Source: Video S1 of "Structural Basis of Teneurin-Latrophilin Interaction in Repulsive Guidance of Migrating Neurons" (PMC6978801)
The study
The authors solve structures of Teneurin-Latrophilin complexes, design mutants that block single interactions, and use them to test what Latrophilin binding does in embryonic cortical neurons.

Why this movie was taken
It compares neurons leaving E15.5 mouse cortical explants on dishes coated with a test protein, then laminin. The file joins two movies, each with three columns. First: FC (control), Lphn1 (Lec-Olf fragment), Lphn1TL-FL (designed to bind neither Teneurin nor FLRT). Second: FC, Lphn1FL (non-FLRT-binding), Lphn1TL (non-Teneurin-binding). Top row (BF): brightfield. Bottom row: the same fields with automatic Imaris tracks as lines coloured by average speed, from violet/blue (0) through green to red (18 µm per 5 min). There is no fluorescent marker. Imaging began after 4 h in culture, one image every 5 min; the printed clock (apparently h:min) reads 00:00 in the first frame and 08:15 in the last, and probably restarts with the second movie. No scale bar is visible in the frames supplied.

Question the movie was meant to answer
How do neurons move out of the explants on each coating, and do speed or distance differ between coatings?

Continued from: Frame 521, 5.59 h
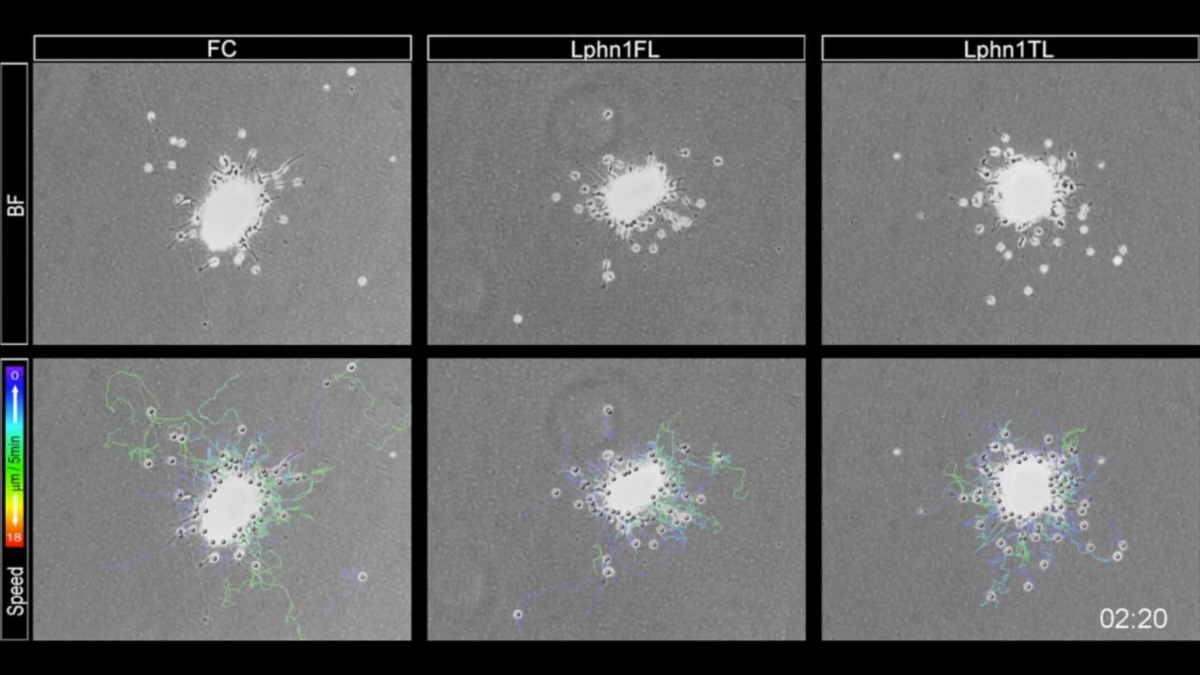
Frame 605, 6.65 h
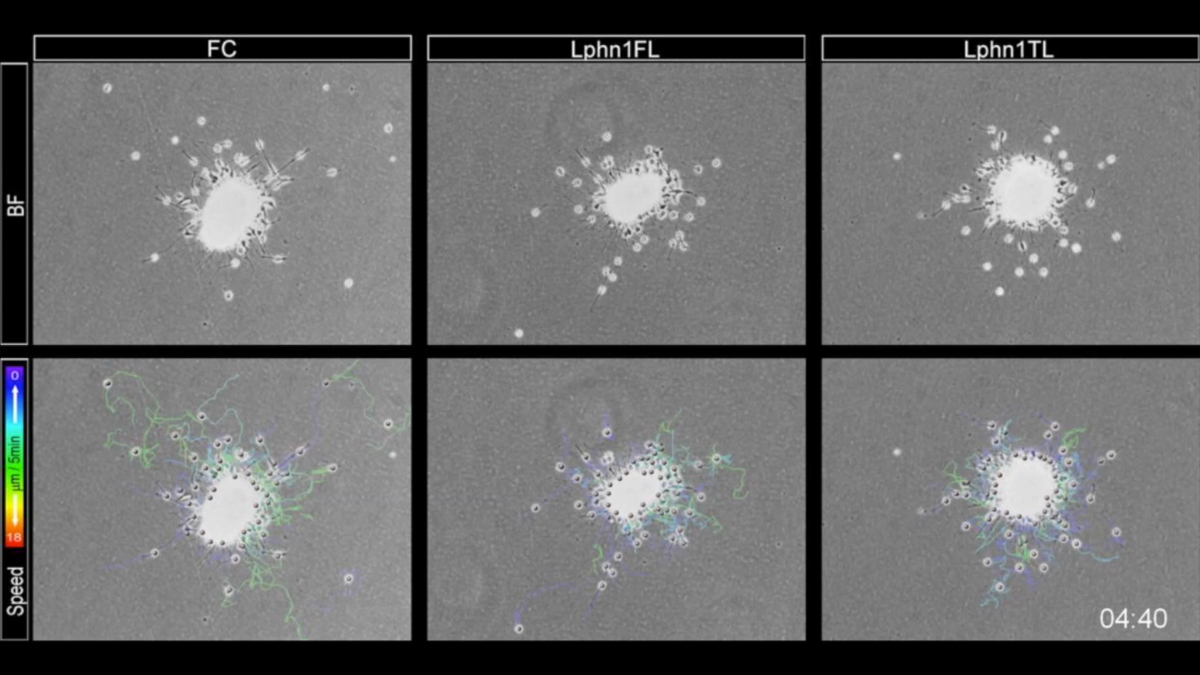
Neurons on FC now gain the most ground, those on Lphn1FL advance a little, and those on Lphn1TL gain nothing on average because advances and returns cancel. On FC, an emigrant already well clear of the explant continues outward, and others have separated from its lower and right-hand borders, where there was little spread before.

On Lphn1TL, the outer neurons below the explant shift places without advancing beyond their 02:20 limit. One bright, round outlier at lower right reverses, creeping and then moving faster toward the explant, so at least this cell still crawls but no longer outward. On the left and upper sides, by contrast, neurons keep moving out, some in a row with processes extended ahead of them, so the coating does not stop outward travel everywhere. The halo there started nearer the explant, which may leave more room to advance.

On Lphn1FL, neurons to the left and in a chain at lower left edge outward behind an extended process, probably sharing a path, but the isolated one above the explant moves back toward it. Return could reflect preference for neighbours or random repolarization.

The zero net gain on Lphn1TL weakens my earlier suggestion that losing Teneurin binding frees neurons. Restraint by the remaining contact is possible, but a side-to-side difference around one explant shows how much local conditions matter.

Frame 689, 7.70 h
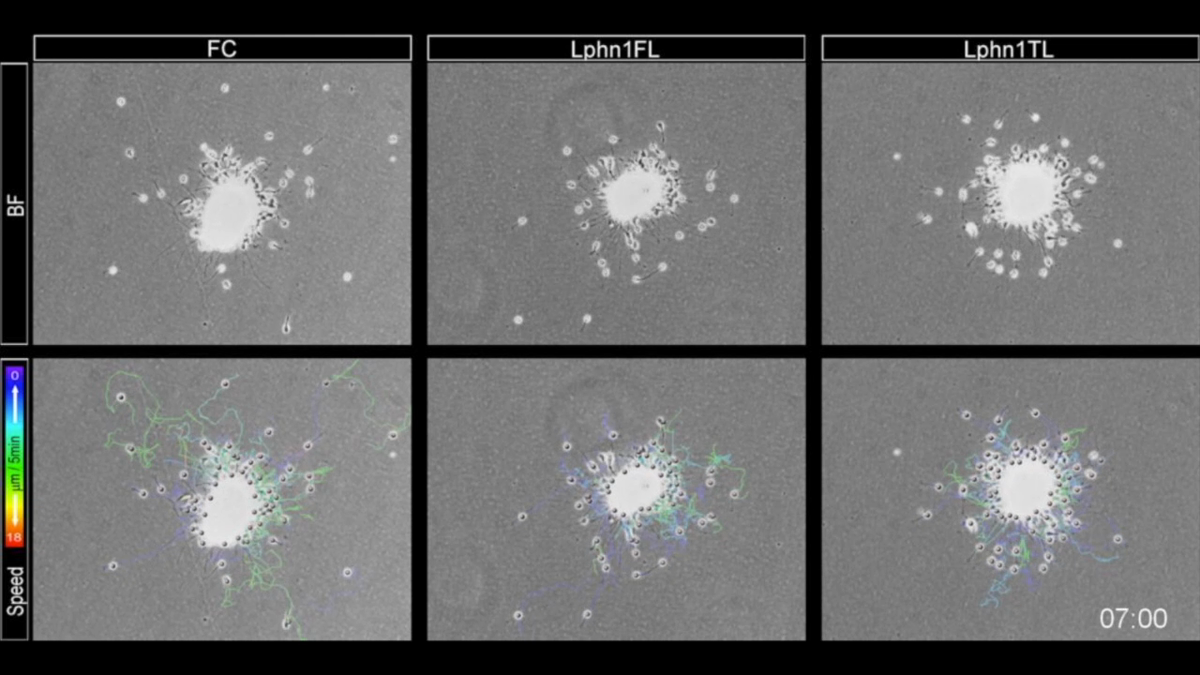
Neurons on Lphn1TL now behave differently on different sides of the explant. Below, more of them leave, processes fan from the border and the halo fills in, yet its outer limit draws inward as the leading cells move back, and the outlier to the right hardly advances. On the left and upper sides, several neurons keep creeping outward along fairly straight paths and become the farthest emigrants there. Crawling, detachment and sustained outward polarity are therefore all possible on this coating, at a slow pace. The inward turn below could come from the remaining FLRT contact, from attraction to neighbours, since two emigrants at lower left seem to come together, or from random turning.

On FC, a neuron with a long process travels from the lower side almost to the field edge, mostly late in the interval. Others move outward above and at lower left, while one distant emigrant turns partly back.

On Lphn1FL, an emigrant leaves the lower group and travels well beyond it as that halo broadens, and others spread to the right. The Lphn1FL halo has widened while most Lphn1TL neurons remain within the distance they had reached before, so the two mutants no longer look alike. Shared restraint by either contact is less secure, with one explant each.

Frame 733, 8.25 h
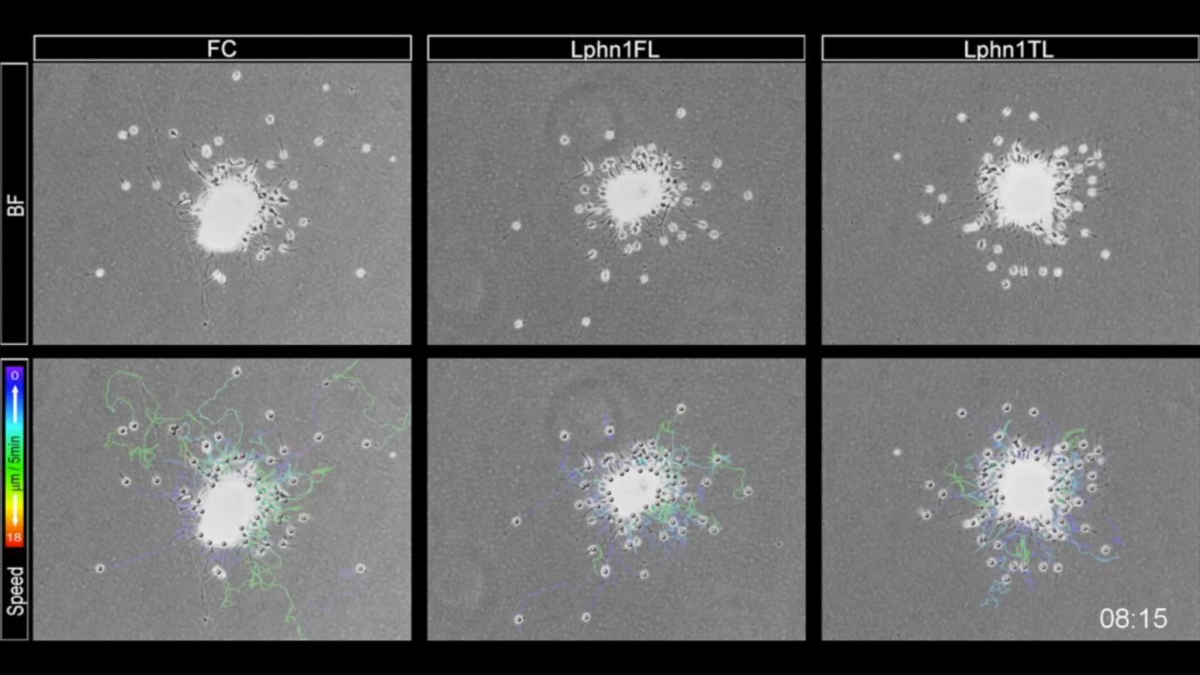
Neurons on all three coatings are still motile at the end, but outward and returning movements largely offset each other. On FC, the lower runner leaves the field, so its full travel is lost, and cells above and to the left edge outward. The upper-left outlier and the one near the right-hand edge meanwhile come back toward the explant. Two FC neurons below it meet and stay touching for about 50 minutes, so lasting contact also occurs without Lphn1; adhesion or chance could explain it.

On Lphn1FL, neurons above and to the right move outward while some in the lower group draw back, and the two farthest scarcely move. On Lphn1TL, the lower emigrants hold an arc at a similar distance, the right-hand outlier returns, and cells gather at the explant's lower right corner, while the left and upper emigrants still creep outward.

Lphn1TL neurons thus leave readily but stay closest, with more slow tracks than FC. Their halo was also the most compact at 00:00, and over the whole recording it widened about as much as that on Lphn1FL. The slow pace of the outermost neurons, rather than a failure to hold direction, separates both mutants from FC. A remaining contact could set that pace, but without matched Lphn1, neither partial rescue nor separate Teneurin and FLRT roles can be established here.

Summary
Young cortical neurons leave each explant and crawl on laminin, probably by extending a leading process, gripping through integrins and drawing the soma after it. Coated Lphn1 can act only as an external ligand for Teneurin and FLRT on these cells. In the first experiment, neurons had already spread on FC and Lphn1TL-FL at 00:00, but few had left the Lphn1 explant, and several of those returned to it within 90 minutes. To 04:40 neurons mostly wound and turned. By 07:00 some made sustained outward runs on FC, where two left the field, and on Lphn1TL-FL. The Lphn1 halo stayed sparse, with repeated outward trips undone by returns, although one slow neuron crept straight out for hours.

In the second experiment, neurons had left all three explants by its own 00:00. FC neurons ranged farthest by 04:40. On Lphn1FL, emigrants alternated runs, slow creeping and returns. On Lphn1TL, more neurons left by 07:00; outer cells below the explant drew back into an arc while those to the left and above kept creeping outward. Dispersal thus depended on exit, speed and direction.

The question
Partly. Neurons leave mostly singly, on winding paths with outward runs, pauses and returns. In the first experiment, fewer disperse on Lphn1 than on FC or Lphn1TL-FL (about 7, 26 and 35 emigrants clear of the explant at 00:00), which fits receptor binding restraining migration. Emigrants on Lphn1 cover about as much ground per half hour as on the other coatings, but gain less outward distance, and about 35% of their half-hour steps lead back, against 18% on FC and 29% on Lphn1TL-FL. Distance and exit therefore differ more visibly than speed, from few, faint cells. In the second, half-hour displacement averages about 30% less on either mutant than on FC, and the tracks of both are mostly slow. Much of that comes from fast FC outliers; near the explants the difference shrinks and is not clear. Single explants, differing starting halos and no unmutated Lphn1 beside the single mutants prevent assigning separate roles to Teneurin and FLRT.

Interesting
1. Pace and direction seem separable. On Lphn1, neurons move at ordinary pace but often return, while one slow neuron that hardly turned went farthest, over one and a half explant diameters. On Lphn1TL, neurons hold direction over two hours about as well as on FC, yet the outermost travel about half as far per half hour. In stripe assays, the related Lphn3 repels cortical neurons through FLRT binding (PMC7527468), so withdrawal from the coating could explain returns on Lphn1; attraction to the explant or chance would look similar. Confidence is low. Test: measure speed and directional persistence separately on many explants, and on dispersed neurons without an explant.

2. Some neurons line up along radial processes or in strings, on Lphn1TL-FL and in the second experiment. They may follow neurites or one another, so coatings could act partly through neurite growth. Confidence is low. Test: label neurites and nuclei sparsely and ask whether somata follow existing processes.

3. Two FC neurons met and stayed touching for about 50 minutes, so lasting contact does not need coated Lphn1. Adhesion between neurons could compete with dispersal. The contact is fairly clear, its cause uncertain. Test: compare contact durations across coatings with chance encounters, then block cell-surface Teneurin, FLRT or cadherins.

